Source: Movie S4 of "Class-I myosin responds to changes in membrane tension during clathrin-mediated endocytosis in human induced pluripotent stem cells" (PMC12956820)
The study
The authors genome-edit human stem cells so that endocytic and actin-associated proteins fluoresce at their natural levels, film them at the plasma membrane by TIRF microscopy, and test how these proteins behave when membrane tension is changed.

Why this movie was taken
It belongs to the microaspiration experiment, in which a micropipette attached to the edge of one cell in a colony pulls on its membrane during filming to raise tension. The cells are otherwise wild type. Four panels, left to right: AP2-RFP (endocytic coat; magenta in the merge), Dnm2-GFP (dynamin2, the scission factor; green), ArpC3-JF635 (a subunit of the Arp2/3 complex, which nucleates branched actin; cyan), and the merge. Single channels are in grey. One frame per second, played at 10 per second; the printed clock runs from 00:00 to 04:46. Scale bar 5 µm. The caption does not mention the pipette (the text does), and neither the moment aspiration starts nor the pipette's position is labelled.

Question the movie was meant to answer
Does the amount or distribution of the Arp2/3 complex at the cell membrane change when the membrane is pulled, and if so where?

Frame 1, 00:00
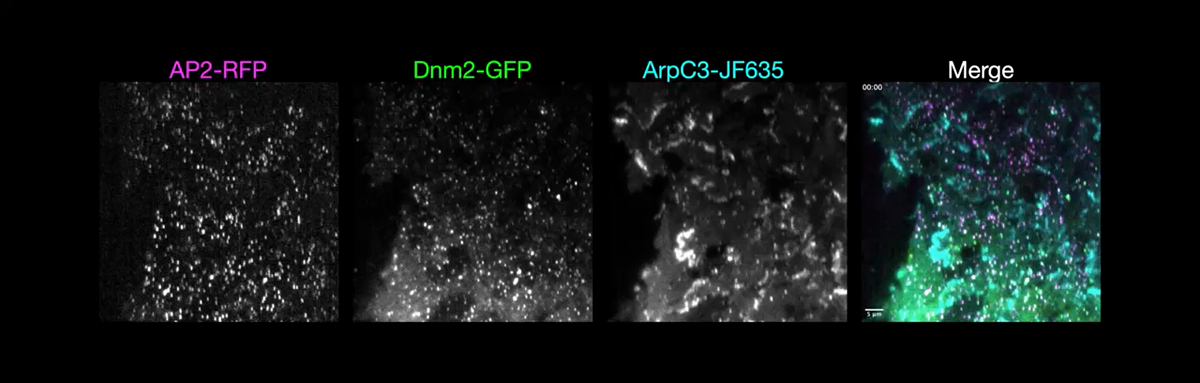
These stem cells are taking up membrane and cargo through many clathrin-coated pits on the surface resting on the glass, the thin layer TIRF illuminates. From other work, AP2 links clathrin to the membrane and cargo as a pit forms; dynamin2 gathers mainly late, at the neck, and cuts the vesicle free. Arp2/3 nucleates actin branches whose growth can help bend and pull in the membrane, help that matters more when tension resists bending. The same complex builds lamellipodia and ruffles, so pits and the cell edge draw on a shared pool. Pulling on one cell tests whether tension changes where that pool works.

Endocytosis is already active: AP2 puncta cover the adherent membrane, some without obvious dynamin2, probably younger or stalled coats, and others overlapping it. ArpC3 is mostly in ribbons and patches much larger than pits, notably a curled patch inside the lower cell, probably branched-actin ruffles or protrusions. The lower cell's smooth, slanting free margin has no continuous ArpC3 band, while short ribbons lie near the upper margin. The diffuse dynamin2 haze, stronger in the lower cell, probably reflects cytosol close to the glass; the dark gaps may be where membrane lifts away or organelles exclude cytosol. Nothing here shows whether pulling has begun, so this is only a provisional baseline.

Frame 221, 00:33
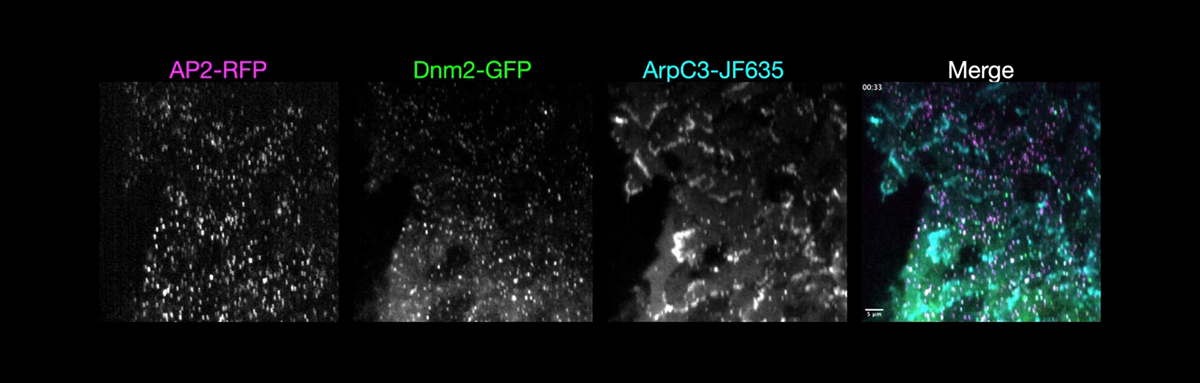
Branched-actin networks are being rebuilt locally, with no cell-wide shift in Arp2/3. In the lower cell, the ArpC3 patch stays in place while its open curl gradually thickens and partly fills in, which fits ongoing nucleation and disassembly within one ruffle-like structure. The upper cell gains a thin ArpC3 rim around a small lobe facing the cell-free gap, clear by about 20 seconds, probably a local protrusion driven by new branching at its edge.

The lower cell's slanting margin still lacks a continuous ArpC3 band. It even becomes smoother, as a faint spike fades and a bright bulge farther down dims. That could be early tautening, but ordinary retraction would look the same, so it does not date the pull.

Endocytosis continues: many AP2 coats hold position while some dynamin2 spots appear or vanish. Coats often last longer than 33 seconds in other mammalian cells, so this persistence does not indicate stalling.

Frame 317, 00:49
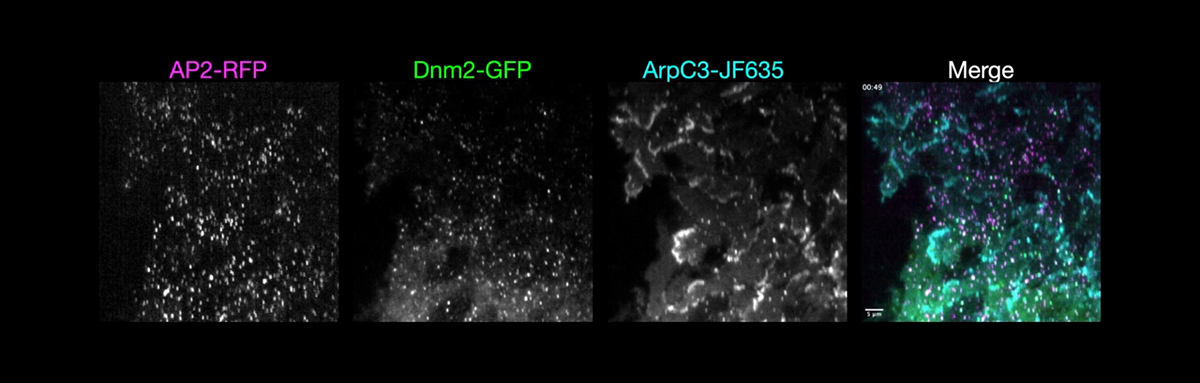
The membrane strip along the lower cell's slanting margin suddenly thins or lifts away from the glass, the clearest mechanical event so far. Within about a second, at 00:34, diffuse ArpC3 there drops by roughly half at the narrow upper tip and by 15-20% farther down, and the tip withdraws from view. By 00:49 the margin has lost over a third of its ArpC3 haze, while haze just inside the colony is steady. The AP2 coats along the margin fade to about half their brightness without sliding, whereas those in the central cluster keep theirs. So the membrane is probably being raised out of the TIRF layer rather than dragged sideways. Ordinary actin-driven retraction would rarely act along a whole margin in one second; this may be the start of aspiration, though a spontaneous detachment would look similar.

Arp2/3 has not yet answered. No ArpC3 band forms at the margin and the field as a whole does not brighten. The large ruffle-like patch keeps its place while ArpC3 concentrates in a rounded arc facing the margin, around a dimmer interior, probably because branched actin turns over faster inside. The upper cell's small lobe broadens slightly within its rim, and a bright ribbon end near that cell's outer edge fades. Dynamin2 spots keep turning over.

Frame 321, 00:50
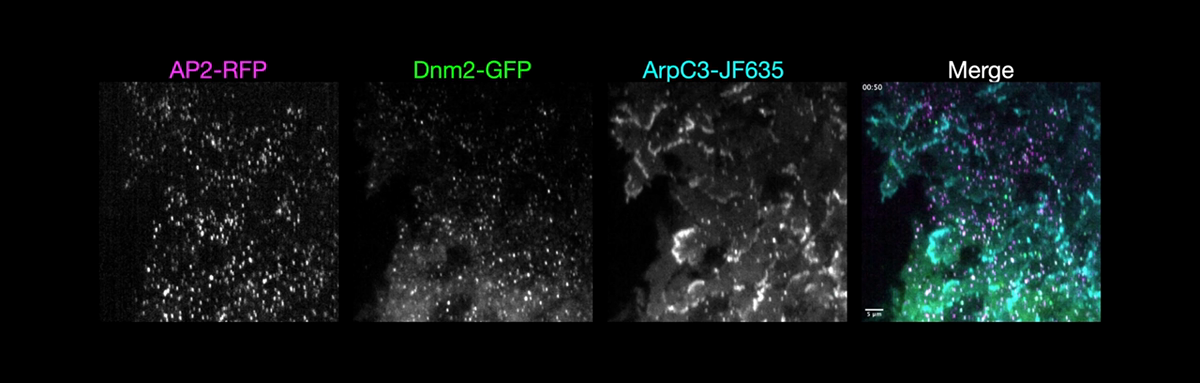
The Arp2/3 network is essentially unchanged over this one second. The ArpC3 arc of the large ruffle-like patch, the ribbons among the neighbouring cells and the small pit-sized spots keep their places and shapes, as expected when most branched actin turns over in seconds to tens of seconds. AP2 coats and most dynamin2 spots also persist, and no individual scission event can be picked out.

The lower cell's free margin also holds still. It keeps the thinned, dim outline left by the sudden loss at 00:34, with no outward step, no further abrupt withdrawal and no ArpC3 rim. Whatever force acted there is therefore either steady or relaxed: a membrane held under constant pull need not move, so this interval cannot tell sustained tension from none. Sixteen seconds after that loss, branched actin has still not built up at the margin itself.

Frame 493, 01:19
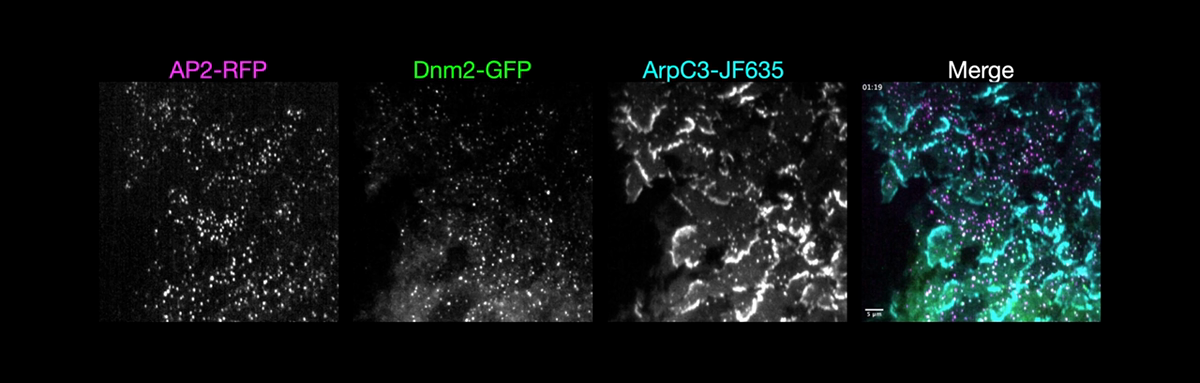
Arp2/3 is now concentrating into discrete branched-actin structures across several neighbouring cells, the first field-wide shift in this movie. It begins within about 20 seconds of the sudden margin loss, first at contacts among the lower cells and along the upper border, then from about 01:10 nearer the gap. Total ArpC3 signal rises by about a quarter, while the diffuse ArpC3 between the ribbons stays level inside the colony. The extra complex therefore probably comes from deeper cytosol outside the TIRF layer and joins assembling ruffles or protrusions. Puncta in all channels sharpen, so focus shifts too, but sharpening alone would not add total signal, and AP2 and dynamin2 do not rise with it.

The lower cell's free margin does the opposite: its haze keeps fading and its visible area shrinks, with no continuous ArpC3 band. By 01:19 only about a third of the AP2 coats first seen along it remain, most having faded in place, while over four-fifths of sites inside the colony still carry AP2. This selective loss suggests membrane lifting off the glass, or coats disassembling there. A small ArpC3 patch lights up in the outlying lobe low on this margin from about 01:07.

The order, margin loss and then ribbons in neighbouring cells, fits a tension response spreading between coupled cells, but a spontaneous wave of ruffling could still look the same.

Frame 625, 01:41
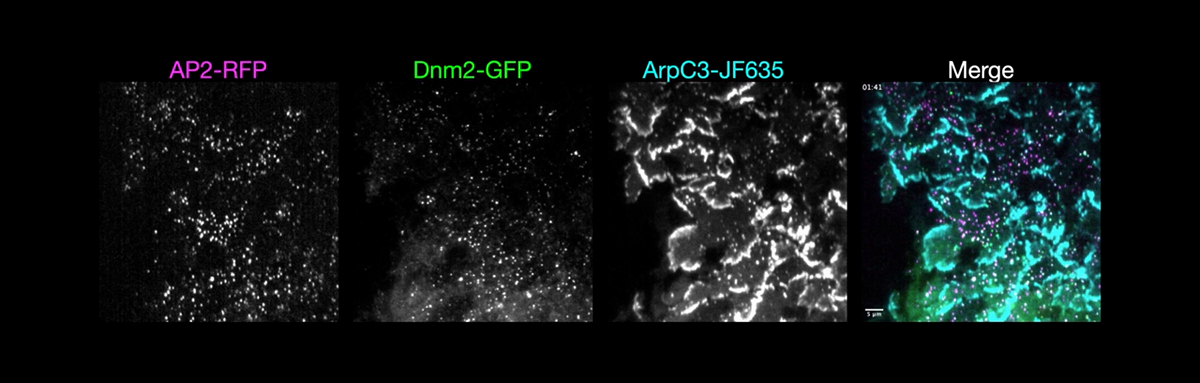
Arp2/3 keeps accumulating across neighbouring cells, and the gain now reaches stretches of edge facing the cell-free gap. The clearest case is a thin, straight ArpC3 ribbon on the gap-facing edge above the large ruffle-like patch. It roughly doubles in brightness, mostly by about 01:33, with little advance, and a few pit-sized ArpC3 spots appear just behind it. New branching there may be pushing against a membrane that resists moving, or may be balanced by retrograde flow. Curved ribbons nearby also strengthen and join up, while the large patch keeps its place as its rim becomes more continuous.

The small ArpC3 patch in the outlying lobe low on the free margin, already present at 01:19, brightens further and persists. The margin between it and the large patch goes on fading, so Arp2/3 is recruited beside the withdrawn membrane rather than along it. This could be a local response to pulling, but an ordinary ruffle remains possible.

AP2 coats inside the colony mostly hold position and dynamin2 spots keep turning over without a matching rise, so the build-up is mainly in larger actin networks. Its sustained growth makes a brief fluctuation less likely, but does not establish tension as the cause.

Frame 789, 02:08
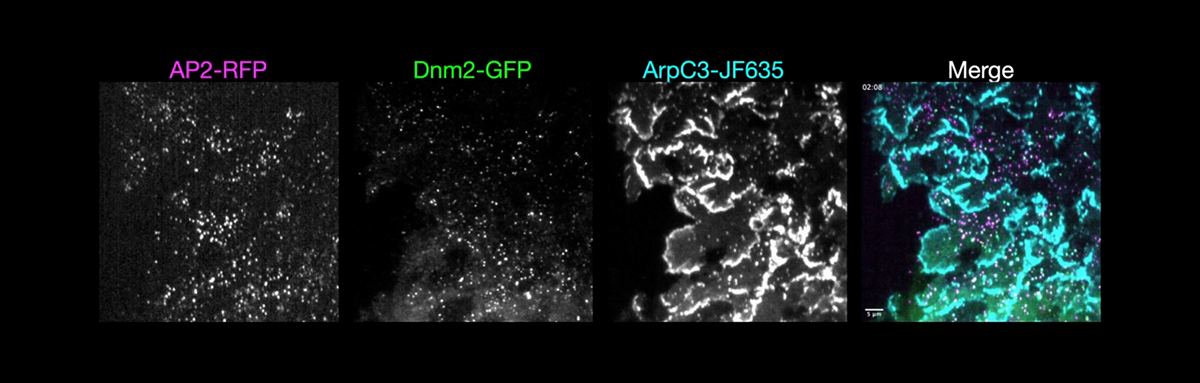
The large ArpC3 patch is changing from an irregular ruffle into a rounded, sheet-like protrusion. Its thick upper arc thins, its broken lower side joins into a nearly continuous rim, and its outer edge creeps toward the gap by roughly a micrometre or less. Arp2/3 probably now nucleates branches mainly along the advancing membrane, with disassembly behind it, as in a lamellipodium.

The last ArpC3 haze outside this rim almost disappears and dynamin2 haze there thins further, so the patch that began several micrometres inside the cell now faces the gap. It has become the edge because the margin beyond it withdrew or lifted out of the TIRF layer, while the patch itself moved little. A few AP2 coats stay behind where that margin lay, which suggests small pieces of membrane still held to the glass.

The straight gap-facing ribbon above thickens and bows outward slightly, so it is no longer simply stalled. Deeper in the colony, an ArpC3 cluster opens into a ring, possibly a circular ruffle.

The AP2 coats between these structures largely stay put, suggesting that protrusion is not dragging the adherent membrane. Whether pulling drives it remains unresolved.

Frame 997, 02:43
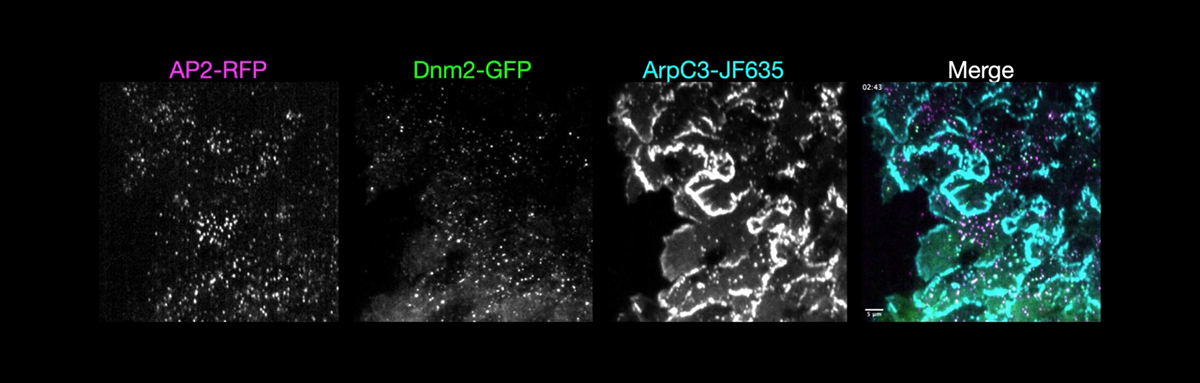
Branched-actin assembly is shifting away from two gap-facing edges toward larger ribbons farther inside the colony. Around the rounded sheet, ArpC3 thins into a weak, patchy outer rim while the sheet barely advances, so its lamellipodium-like phase is probably waning. The bowed edge just above also dims. In contrast, the curved ribbons behind it thicken progressively, join into a winding, almost continuous band and push slightly into neighbouring territory, perhaps as ruffles or overlapping protrusions at cell contacts. Competition for a limited Arp2/3 pool could explain this if these structures belong to one cell, but separately controlled protrusions in neighbouring cells could look the same.

Low on the free margin, faint dynamin2 and ArpC3 haze extends toward the gap and nearly meets the sheet's underside. The lower cell is probably spreading there, or its membrane is settling onto the glass.

AP2 coats mostly stay in place and dynamin2 spots keep turning over, so endocytosis shows no comparable reorganization. The local gains and losses argue against a uniform tension response, but the onset of pulling remains unmarked.

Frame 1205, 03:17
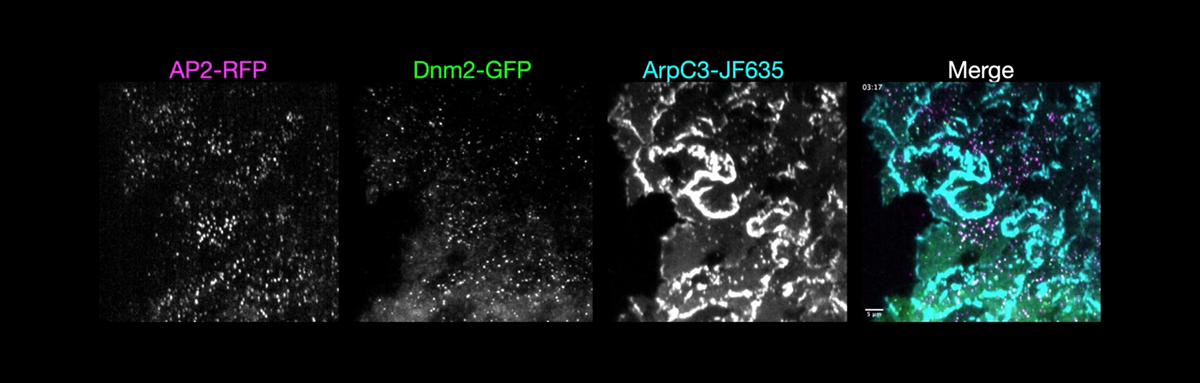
Branched-actin assembly continues to leave the sheet facing the gap and to strengthen at internal edges. The sheet loses most of its remaining ArpC3 rim, with the remnant along its upper margin fading last, yet its outline barely moves. Its protrusive phase has probably ended, with adhesion to the glass holding the spread membrane in place. Below it, the lower cell spreads outward: it closes the notch under the sheet and meets the small outlying lobe, so part of the margin that was lost at 00:34 is covered again, probably by new protrusion or by membrane settling back.

Above the sheet, the winding ArpC3 band thickens and smooths as its lower arc pushes over neighbouring territory by roughly half a micrometre, which suggests slow, sustained protrusion. The ribbon bordering the lower cell also changes, from a thin line into thick, uneven segments, while a shorter ribbon just inside that border fades. Arp2/3 is therefore being reassigned edge by edge. Opposing protrusions or ruffles at this contact are likely, though TIRF cannot tell which cell makes them.

The central AP2 cluster stays put and dynamin2 spots keep turning over, so pits neither move with these networks nor gain dynamin2 in step. The pattern does not favour recruitment only at the free edge, but the unmarked pull leaves its cause open.

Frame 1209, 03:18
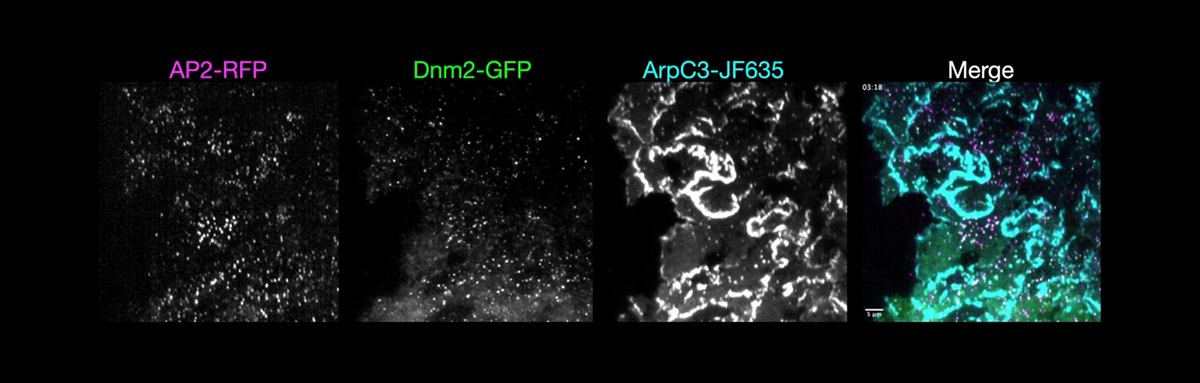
The Arp2/3 networks hold the arrangement they had a second ago. The winding ArpC3 band, the rings and uneven segments at the internal borders, and the small pit-sized spots among them all keep their places and shapes. At the band's recent pace, roughly half a micrometre in about half a minute, one second of growth would be only hundredths of a micrometre, so slow protrusion could continue here without being visible.

The cells' gap-facing margins also stay put, with no sudden outward step or tear and no fresh ArpC3 band, so no abrupt mechanical event shows in this interval. That does not exclude steady tension, because a held membrane need not move.

The central AP2 cluster persists, and the small differences among dynamin2 spots are within frame-to-frame flicker, so no scission event can be assigned.

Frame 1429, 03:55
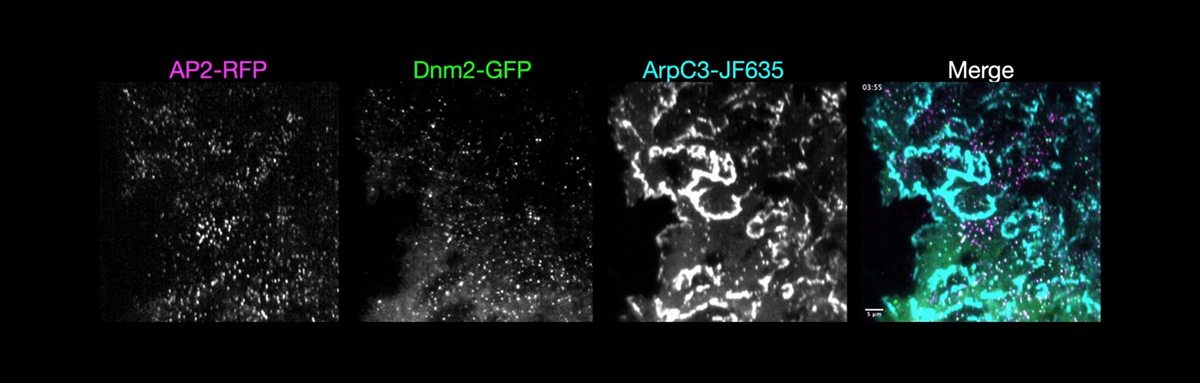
Branched-actin assembly at the internal edges is moving on again. The winding ArpC3 band, which had been thickening and advancing, stops gaining ground: its lower arc stays in place, thins and becomes scalloped, so new branching there probably now only balances disassembly or retrograde flow. The ring deeper in the colony also thins to a narrower rim around a clearer centre, and the ribbon below it breaks into pieces.

The ribbon bordering the lower cell does the opposite. Over the first 20 seconds or so it thickens into a broad, uneven arc, then holds, which suggests a new ruffle or protrusion at that contact. These opposite changes argue against bleaching or focus as the main cause.

The sheet facing the gap keeps only a patchy ArpC3 margin along most of its length, but its upper corner starts again: an ArpC3-rimmed point hooks outward by about 2 µm. Protrusion has therefore narrowed from the whole edge to one corner. Dynamin2 haze and small spots within the sheet become somewhat clearer, so its membrane is probably settling closer to the glass, with some new endocytic sites possible. The central AP2 cluster stays put beside the stalled arc. Nothing here ties these changes to pulling.

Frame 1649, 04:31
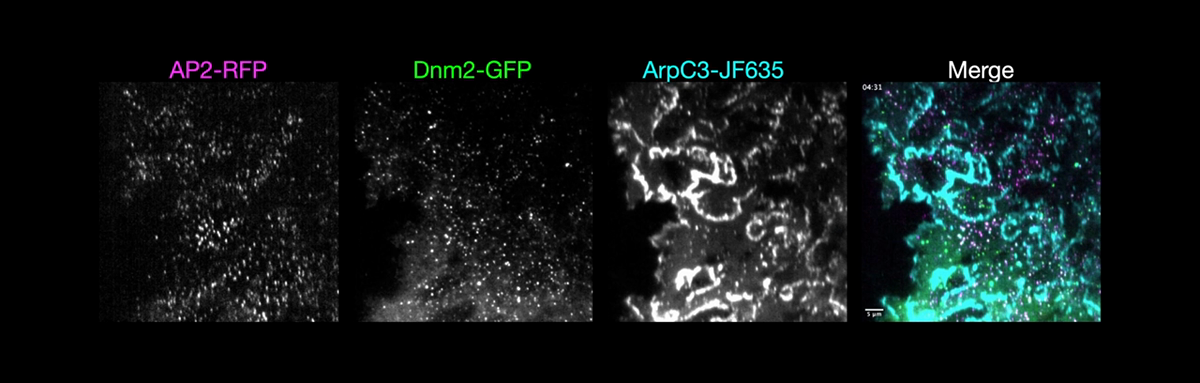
Branched-actin assembly is now waning across most of the winding ArpC3 band. Its lower arc narrows steadily in place into a thin, beaded line, and the stretch facing the gap dims and becomes patchier. Disassembly probably now outpaces new branching, with the remaining nucleation sites isolated along an edge that stays extended, perhaps held by adhesion. Bleaching may contribute, but the diffuse ArpC3 in the lower cell does not fade in step.

Lower in the colony, the broken ribbons inside the lower cell's border reorganize around a dark centre: the pieces nearer the gap gather into a thick arch, the right-hand fragments fuse into a second limb, and a strip below lengthens toward it, probably a ruffle closing on itself. The deeper ring stays put with a slightly thinner rim.

Most of the sheet's gap-facing margin regains no continuous ArpC3 band, but its upper corner keeps pushing into the gap, by another 1.5 µm or so, as an ArpC3-rich point. Arp2/3 is thus still driving local protrusion where the free edge had gone quiet. Small ArpC3 and dynamin2 spots turn over beside the stable central AP2 cluster, so endocytosis continues without a matching decline. The build-up that began soon after the margin loss was therefore not permanent in individual structures, but its link to pulling remains open.

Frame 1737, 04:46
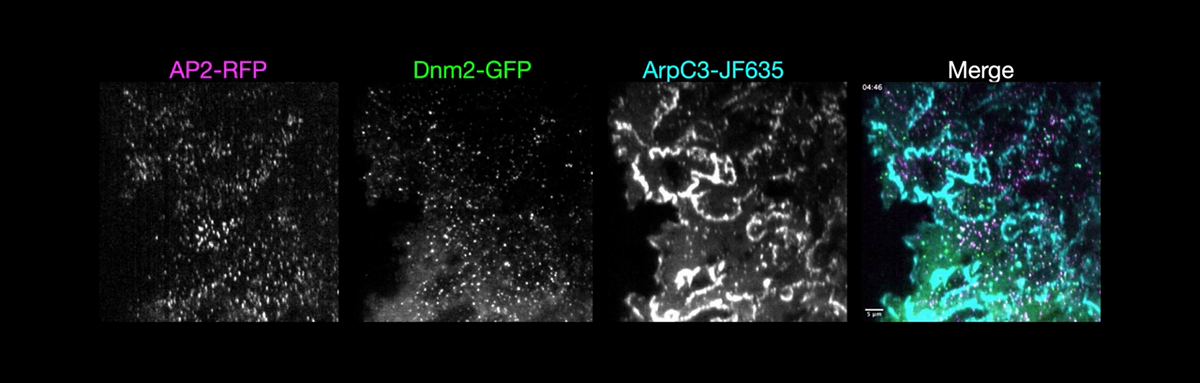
Branched-actin assembly keeps waning along the winding band. The lower arc holds its position while its beads dim and its thinner stretches grow patchier, so it is probably no longer pushing, with scattered Arp2/3 still turning over along an extended edge. The upper part also narrows slowly, though it stays brighter around its clear interior. Loss is not general: the deeper ring keeps its rim and its gap, and a small ArpC3 spot inside it lies with an AP2 and dynamin2 spot, which makes an endocytic pit likely.

In the lower cell, the right-hand limb and the lengthened strip now meet below the dark centre, so the compact patch encloses it more fully, with a gap left at the top. A ruffle closing on itself still fits. The sheet's pointed upper corner stays out in the gap, with only a slight further advance.

The central AP2 cluster persists and dynamin2 spots keep turning over. As the movie ends, Arp2/3 has shifted strongly among cell edges and contacts, without a matching change in pits inside the colony. The abrupt margin loss at 00:34 is the best mark of a mechanical event before this shift, but with the pull unlabelled, a confirmed pre-pull and pull period would be needed to tie the two together.

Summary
These stem cells run two actin-linked processes on one surface: AP2 coats and dynamin2 take in membrane at small pits, while Arp2/3 builds much larger ruffles and protrusions, probably from a shared pool. At 00:00 ArpC3 sits in short ribbons and one irregular patch inside a hazy slanting margin. At 00:34 that margin abruptly dims and its tip withdraws within about a second, probably membrane lifting off the glass; by 01:19 about two-thirds of its AP2 coats have gone, while most sites inside persist. From about 00:50-01:00 ArpC3 gathers into bright ribbons across neighbouring cells, first at deeper contacts, then near the gap, and by 02:08 it outlines gap-facing edges, internal borders and a rounded sheet. Assembly then moves inward: by 03:18 the sheet has lost most of its rim, a winding band behind it has advanced, and the lower cell has spread over part of the lost margin. From about 03:20 the band stalls and fades, while one corner of the sheet pushes 3-4 µm into the gap.

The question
Yes for the change, only probably for the cause. Arp2/3 near the membrane rises clearly: bright ArpC3 structures cover about twice the area by 02:08 and lose only about a fifth of that gain by 04:46. They gather at some gap-facing edges and at internal borders, probably cell contacts, rather than evenly or mainly at pits, and not along the withdrawn margin itself. The pull is unmarked, but the margin loss at 00:34 is a good candidate for it, and the rise begins 15-25 seconds later. Two companion movies of wild-type ArpC3 cells with no pull described show no such rise over about five minutes. A companion Myo1E movie that shows a similar sudden margin loss then gains Myo1E ribbons in the same order. Earlier work also reports that aspirating cells can raise actin density at the leading edge [PMC13015326]. A tension response is therefore likelier than spontaneous ruffling, but one cell group cannot prove it.

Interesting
1. Arp2/3 builds up in several neighbouring cells, starting at contacts away from the margin that was lost, although one cell was pulled. Tension, calcium or a diffusible signal might spread between cells. The timing is clear, the cause uncertain. Marking the pull, imaging calcium and blocking gap junctions would test this.

2. The sheet loses most of its ArpC3 rim between 02:08 and 03:18 while the band behind it strengthens, and its membrane stays spread. Adhesion may hold it without continued branching, and the two networks may compete for Arp2/3. The sequence is clear, competition only a guess. Labelling single cells and adhesions, then locally activating Rac, would help.

3. The central AP2 cluster outlasts its neighbours: about 70% of its sites are still occupied 100 seconds later, against roughly 40-45% elsewhere, although most carry some dynamin2. It could be a clathrin plaque, which in HeLa cells is long-lived and needs integrin αvβ5 [PMC6148028], or sites of repeated pit formation. At the withdrawn margin, by contrast, most coats fade in place, through lifting or disassembly, and a few stay on the glass. Tracking coats with αvβ5 and membrane markers would separate these.

